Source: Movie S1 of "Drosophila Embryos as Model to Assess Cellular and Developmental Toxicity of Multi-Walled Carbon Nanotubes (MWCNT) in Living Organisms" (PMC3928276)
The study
The authors inject multi-walled carbon nanotubes into early Drosophila embryos and follow living embryos to test what the nanotubes do to cells and development.

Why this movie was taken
It follows nanotubes and microtubules together soon after injection. A living embryo was injected at the syncytial blastoderm stage, when the nuclei share one cytoplasm. Green is Jupiter-GFP, a microtubule-binding protein that labels microtubules, including mitotic spindles. Red is the lipophilic dye DiI, used to label the nanotubes (1 mg/ml, in 10% DMSO and water). White arrows were added by the authors to point to nanotubes. One panel, confocal time lapse; the methods give at most three z-levels covering 2 µm per time point. The caption states one frame every 30 s over 60 min; the file holds more frames than this predicts, so exact timing is uncertain. No clock is printed. Scale bar 10 µm.

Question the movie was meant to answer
Where are the injected nanotubes relative to the microtubules over time, and how do the microtubules behave in their presence?

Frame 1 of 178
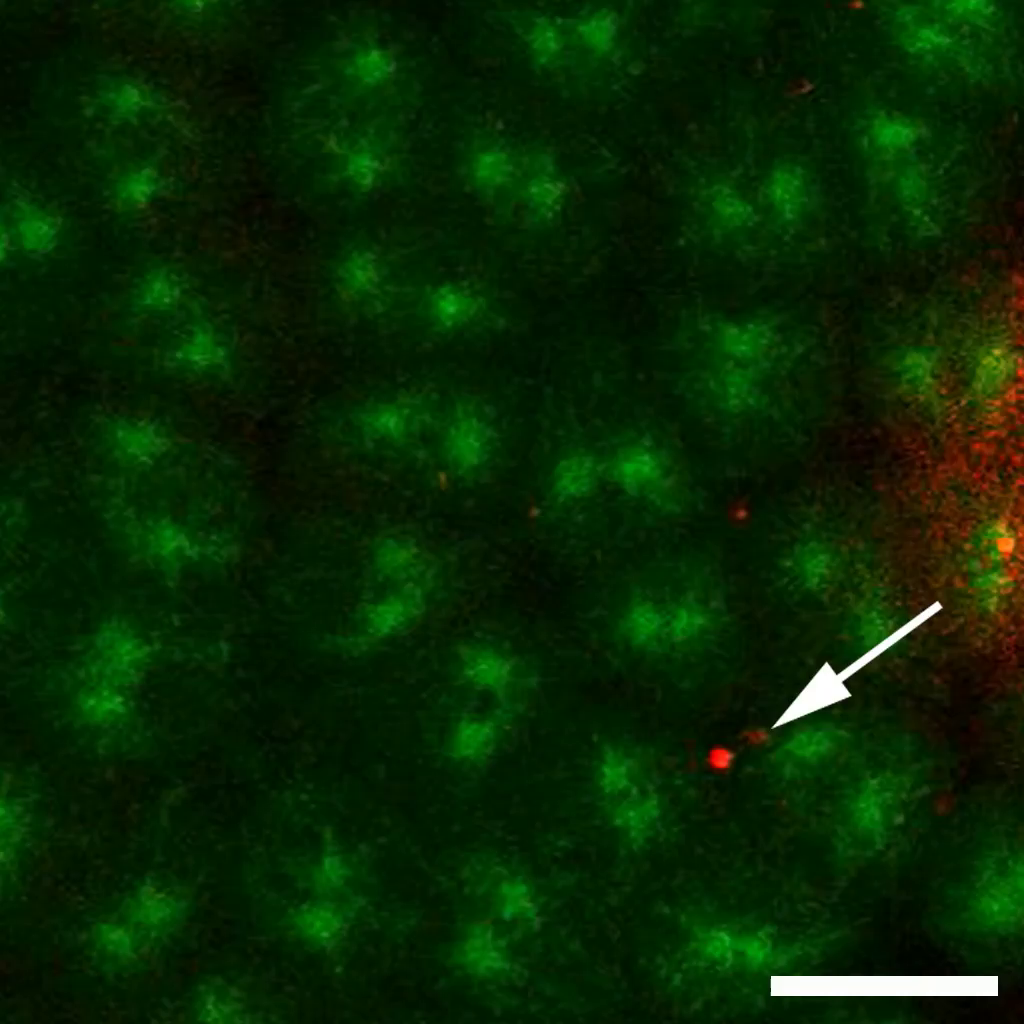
The embryo is a syncytium: many nuclei share one cytoplasm beneath the surface and divide almost synchronously, without full cell membranes between them. Each nucleus carries a pair of centrosomes that nucleate microtubules. These separate around the nucleus, then organise the two poles of a spindle, while their astral microtubules help keep neighbours apart.

Here Jupiter-GFP marks mostly paired, fuzzy asters with fine fibres, about 2–5 µm apart, and no bright, compact spindles. Centrosomes have therefore duplicated and are at varying stages of separation, so the nuclei are probably in interphase or approaching prophase. In one pair, a dark gap between the asters probably marks the nucleus. The density of pairs suggests one of the later syncytial cycles, though this cannot be fixed from one frame.

The experiment asks whether injected nanotubes enter these arrays or disturb their cycling. DiI marks a few discrete particles, including the arrowed ones, mostly lying in cytoplasm between asters; one bright spot overlaps an aster at the edge. There, diffuse DiI probably represents a denser deposit or free dye, since DiI also partitions into the embryo's own lipids. Asters persist beside it, so no gross microtubule loss is evident yet.

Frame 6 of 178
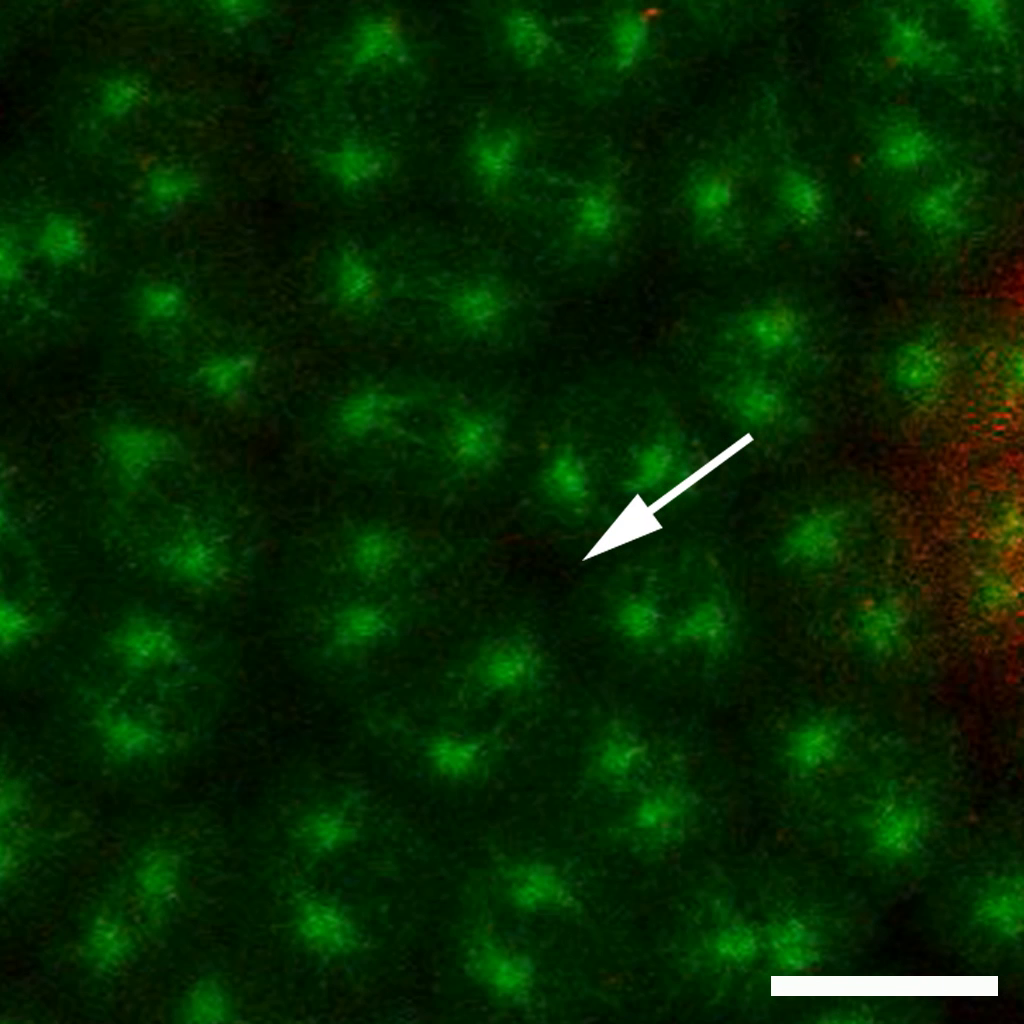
The embryo's duplicated centrosomes are moving apart around their nuclei, the step that sets up the two poles of the coming spindles. Many pairs that were about 2–3 µm apart are now about 4–5 µm apart, though others remain closer. The asters have tightened into rounder foci with fine fibres arching between partners, but no spindle has formed, so the nuclei are probably advancing toward prophase. In other work on fly embryos, cortical dynein and actin-driven cap expansion drive much of this early separation, with kinesin-5 helping hold the poles apart; none is labelled here.

Pairs beside the diffuse DiI also separate, so that deposit is not visibly blocking the process. The discrete DiI particles appear, shift and vanish while the asters persist. One briefly lies beside an aster, but no stable attachment is evident. Cytoplasmic flow or movement out of the thin optical section could explain this, and individual particles cannot be tracked confidently.

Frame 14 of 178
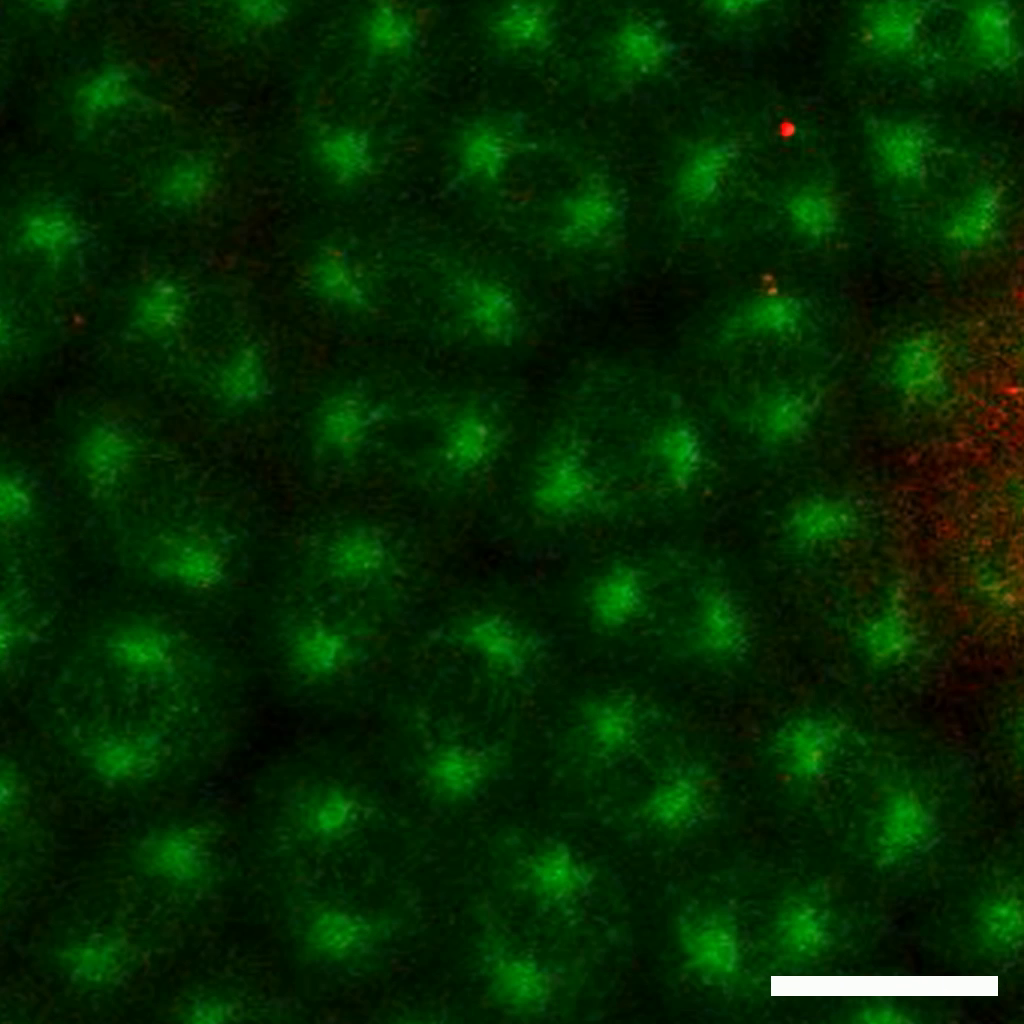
The embryo's slower centrosome pairs are catching up, bringing the nuclei closer to a common stage before spindle assembly. Pairs that were about 3 µm apart now stand roughly 4–5 µm apart, while those already near 5–6 µm have moved only slightly. Separation probably slows as the asters approach opposite sides of the nucleus. Fine Jupiter-GFP fibres curve around rounded, dimmer centres, clearest in one nucleus ringed by microtubules. This fits late interphase or prophase, with an envelope probably still keeping microtubules outside; no compact spindle has formed.

DiI particles behave in different ways. One small cluster stays at the outer edge of the same aster through most of the interval, while other spots appear and vanish. The cluster could be caught among astral microtubules or simply lie in slow-moving cytoplasm beside them; DiI alone cannot prove it is nanotubes. That aster still separates from its partner, so this contact causes no visible block.

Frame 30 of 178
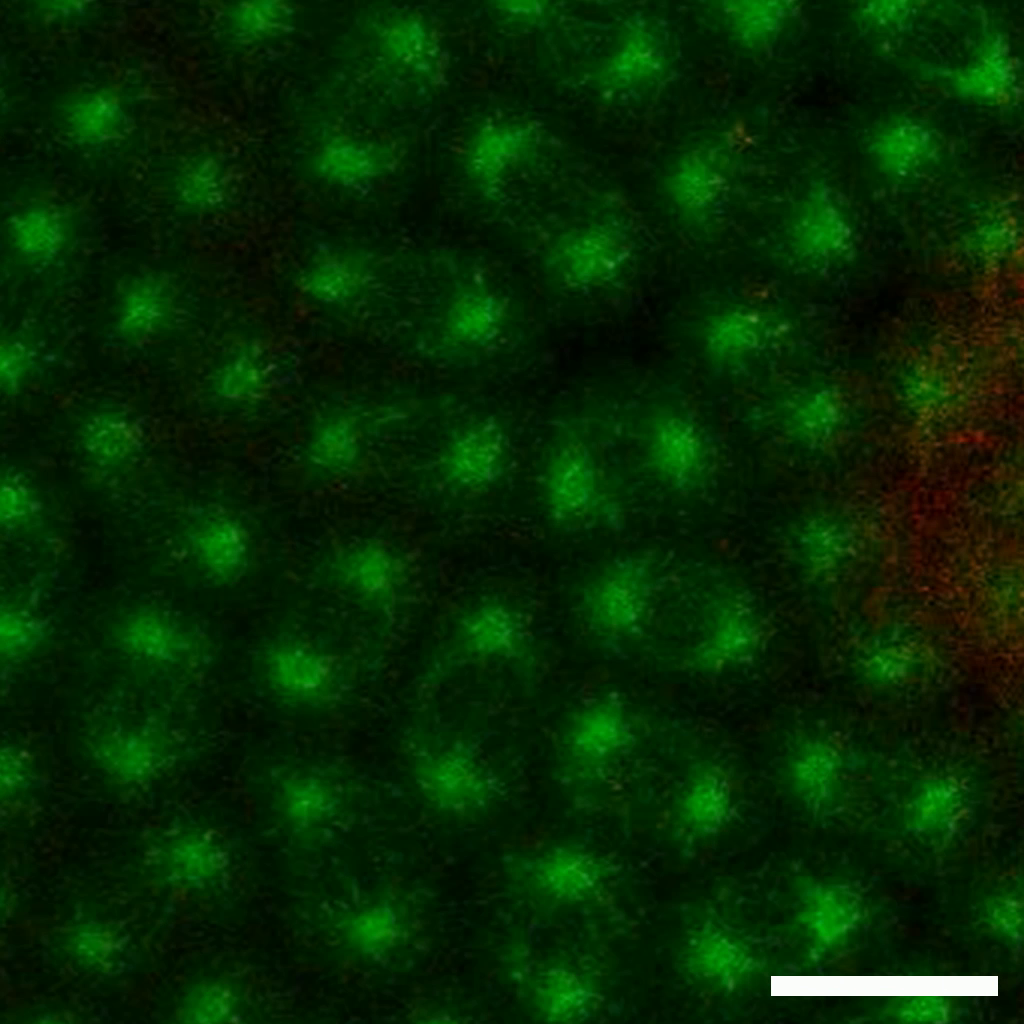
The embryo is completing centrosome separation while still holding off spindle assembly. Many pairs widen by only about 0.5 µm, and most now lie roughly 5–6 µm apart. One of the widest reaches about 7 µm, with Jupiter-GFP fibres bowing from both asters around a dark, rounded nucleus. Microtubules still skirt the nuclei rather than cross them, so the envelopes are probably still excluding them, in late interphase or prophase. The slower, more uniform spacing supports the idea that the asters are nearing opposite sides of the nuclei; some pairs also rotate slightly.

The small DiI cluster remains near its aster but fades and does not closely follow the aster's shift, which makes firm attachment less likely. Another particle comes within about 2 µm of a neighbouring aster's centre, backs off to 3–4 µm, then hovers at 2–3 µm as it fades. That back-and-forth fits loose drift at the margin of the astral array better than a motor run toward the centrosome. Other particles come and go between nuclei. Asters bordering the diffuse DiI persist, some looking dimmer; being slightly out of focus could explain this as well as microtubule loss.

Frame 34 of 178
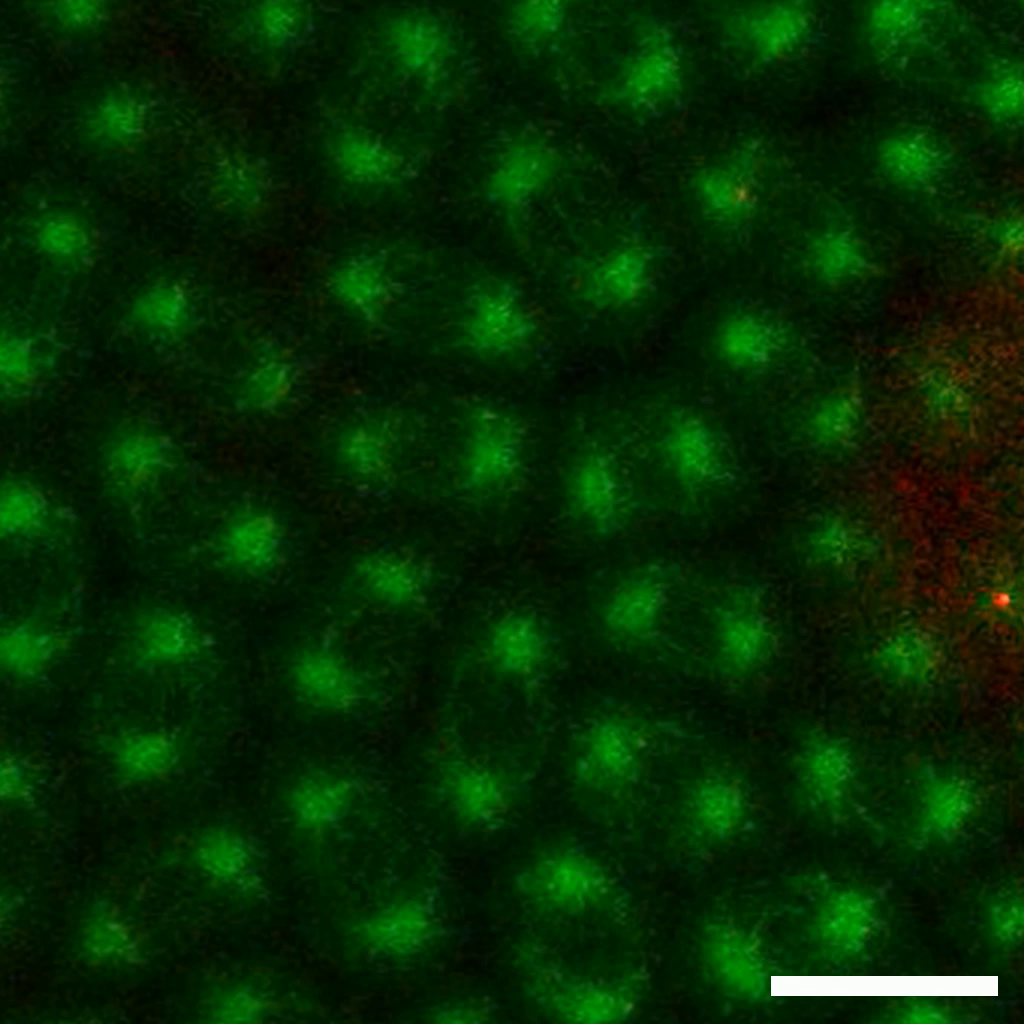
The embryo has nearly stopped widening its centrosome pairs and is holding its nuclei just short of spindle assembly. Most pairs keep a spacing of about 5–6 µm, and the widest stays near 7 µm, supporting the idea that separation is reaching its limit. Jupiter-GFP fibres still arch around dim nuclear centres, so the envelopes probably still keep microtubules out. The asters drift together by up to about 1 µm, less near the DiI deposit, suggesting slow flow or strain of the shared cytoplasm, though some could be movement of the whole embryo.

The DiI particle that hovered at one aster's margin drops out of the section, and soon a spot overlaps the same aster, 0.7–0.9 µm from its centre in two successive frames. It may be the same particle moved inward by about 2 µm, perhaps along astral microtubules, or a different one that floated in; the gap in detection leaves this open. A brighter DiI spot appears within the diffuse deposit, perhaps a nanotube aggregate entering focus. The particle-bearing aster stays focused, with no visible local microtubule loss.

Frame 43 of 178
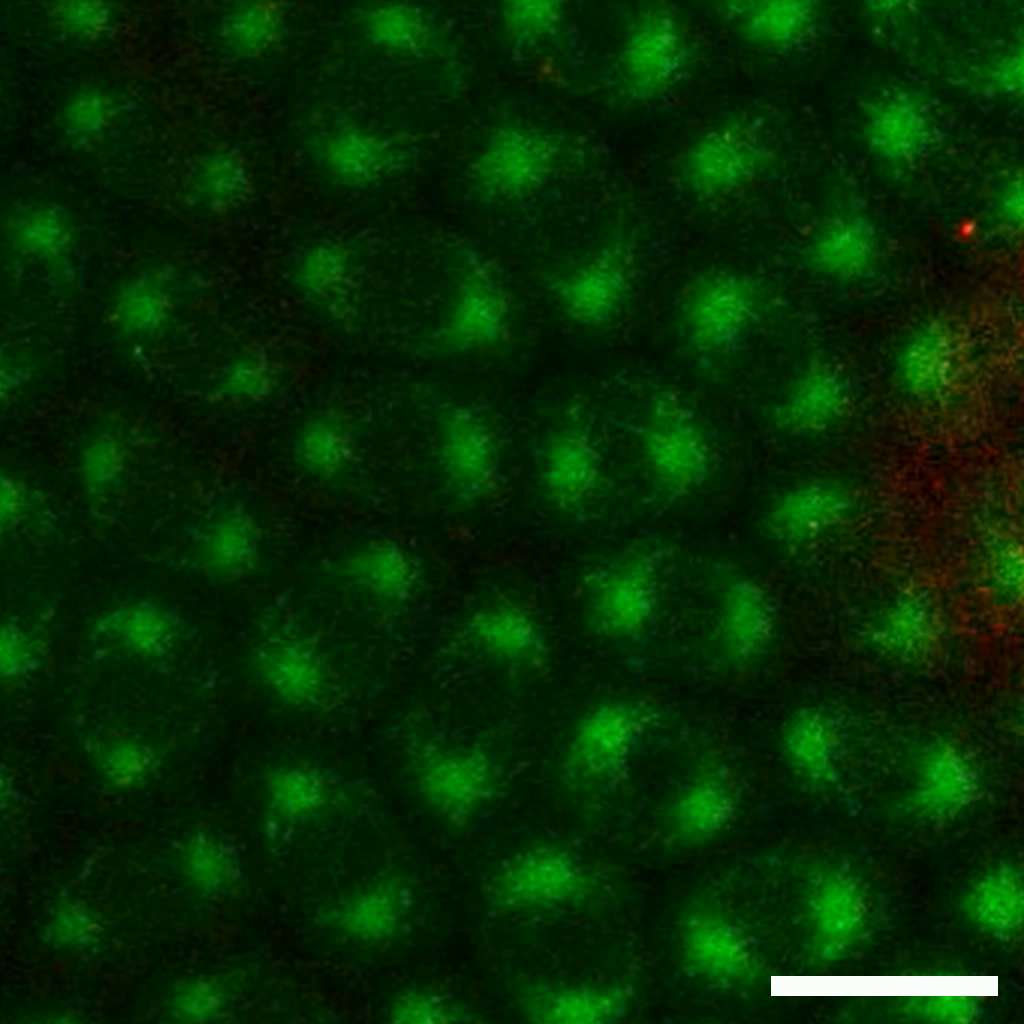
The embryo's centrosomes are still pushing apart, so the earlier reading that separation had nearly stopped was premature. Many pairs gain another 0.5–1 µm, reaching about 6–7 µm, while some of the already wide pairs barely change, as expected when asters near opposite sides of their nuclei. Jupiter-GFP fibres outline larger dim ovals, so the nuclei are probably still swelling, with envelopes that exclude most microtubules; fibres briefly spanning one pair may run over its nucleus. No spindle has formed.

Asters bordering the DiI deposit now look brighter and more compact, which favours a focus change over lasting microtubule loss as the reason for their dimness. The particle on one aster stays at its flank and travels with it for several frames, then is nearly lost from view. That suggests temporary trapping in the astral array rather than sustained transport to the centrosome. A bright particle flickers in and out beside an aster at the deposit's edge, without visibly disrupting it.

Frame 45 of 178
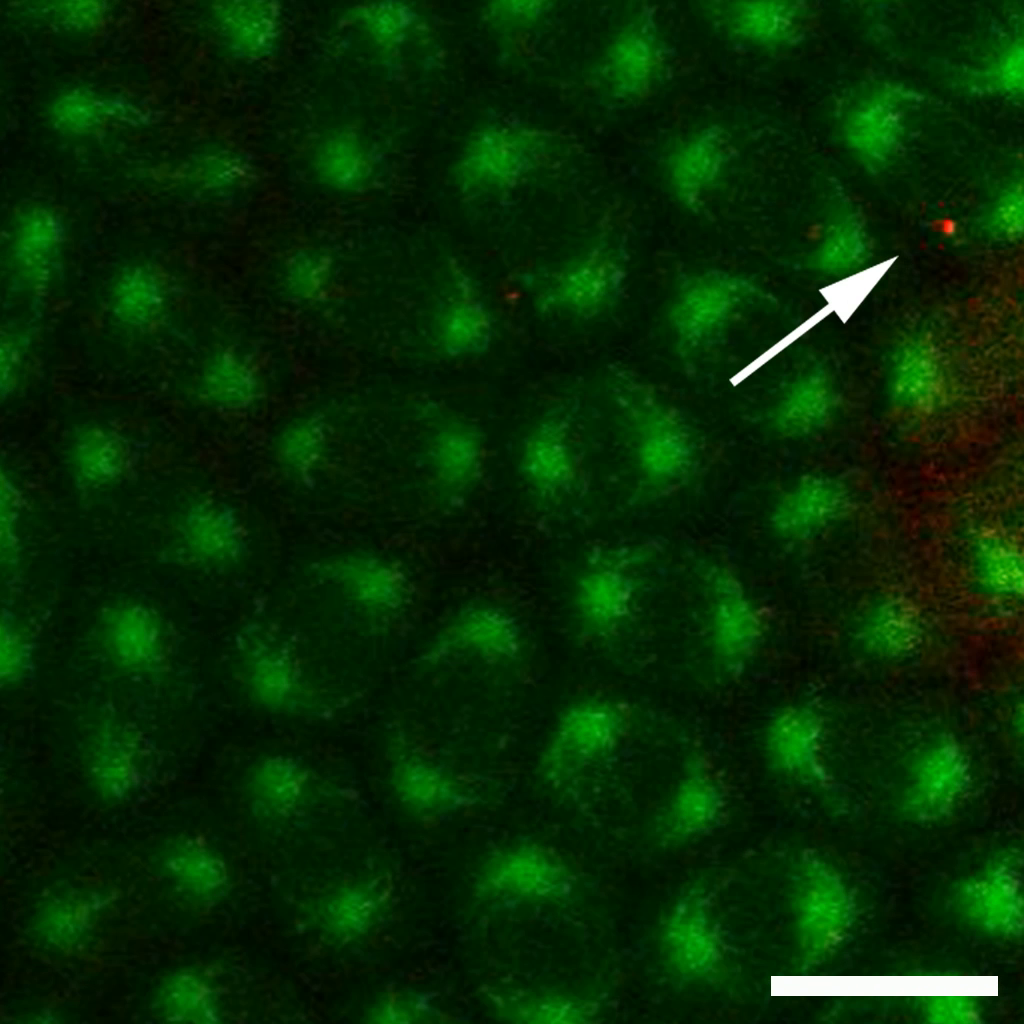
The embryo's asters are reorganising from round foci into crescents that hug the nuclei, while pair spacing barely changes. Jupiter-GFP fibres now sweep from many asters along the nuclear rim, and the fibre that spanned one central pair is gone, so it was transient. Most nuclei still have dim interiors, suggesting their envelopes keep microtubules out. At the edge farthest from the DiI deposit, one pair sends straighter bundles inward from both asters by the last frame. This may be the first spindle assembly, probably after local envelope breakdown, but one frame cannot establish it. In other work, fly mitoses often spread as waves, which could explain an early start there.

The arrowed DiI particle shifts about 0.8 µm in the same direction as neighbouring asters, so cytoplasmic or whole-embryo drift explains its motion without motor transport. A fainter particle sits at the nucleus-facing flank of another aster, and one newly appears between nuclei. Neither visibly disrupts nearby microtubules.

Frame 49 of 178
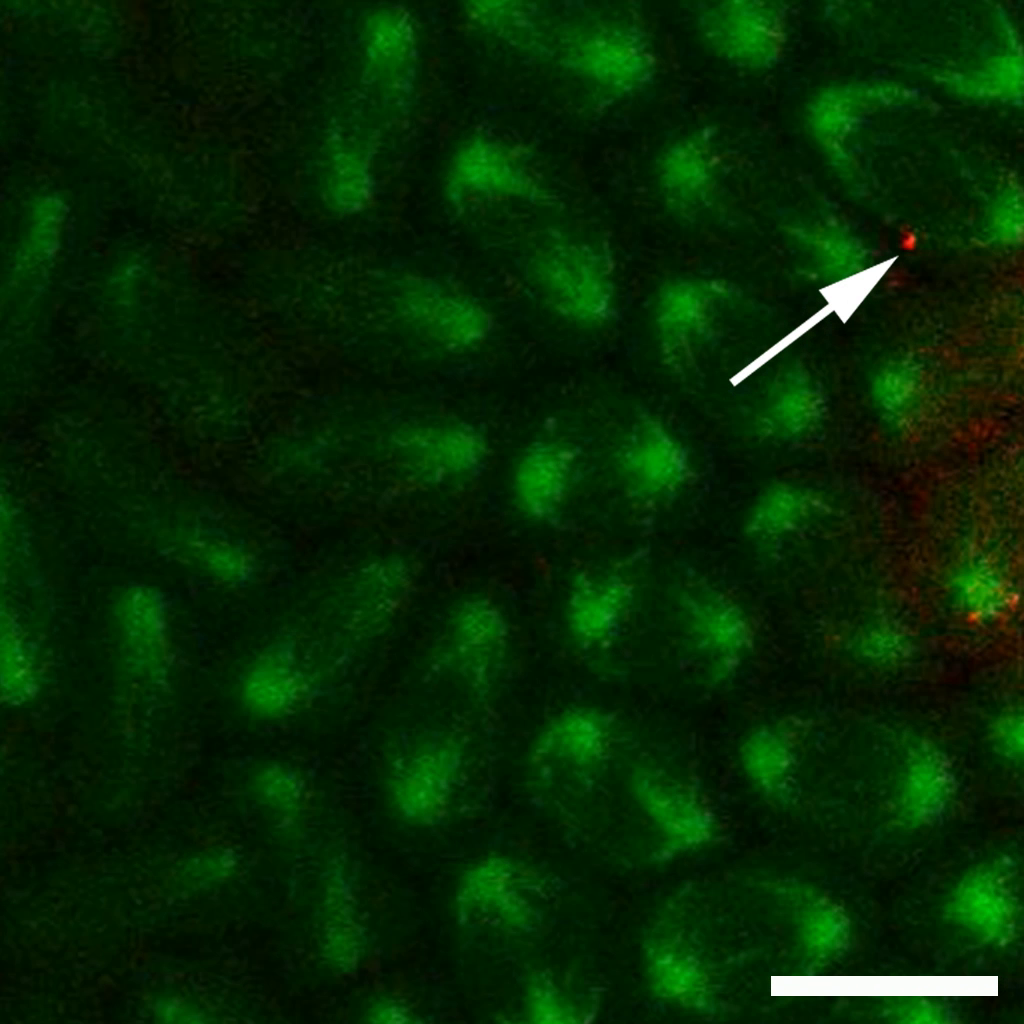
The embryo is entering spindle assembly as a wave that begins among nuclei far from the DiI deposit and advances toward it. Little changes at first. Then, in the last two frames, the round asters on that far side give way to narrow, elongated arrays, with Jupiter-GFP fibres crossing ground that was dark. This supports the earlier hint of a first spindle there: envelopes have probably opened near the poles, letting microtubules reach the chromosomes. Many of these arrays are dim, probably partly because they lie out of focus. Nuclei nearer the deposit keep dark centres flanked by asters, so they are probably still in prophase. In other work, Cdk1 activity spreads this way through the syncytium; local slowing by the injection remains possible.

The arrowed particle moves about 1.7 µm while a neighbouring aster shifts similarly, again favouring shared drift. New DiI spots touch an aster within the deposit, which stays compact; another nearby dims, possibly through focus.

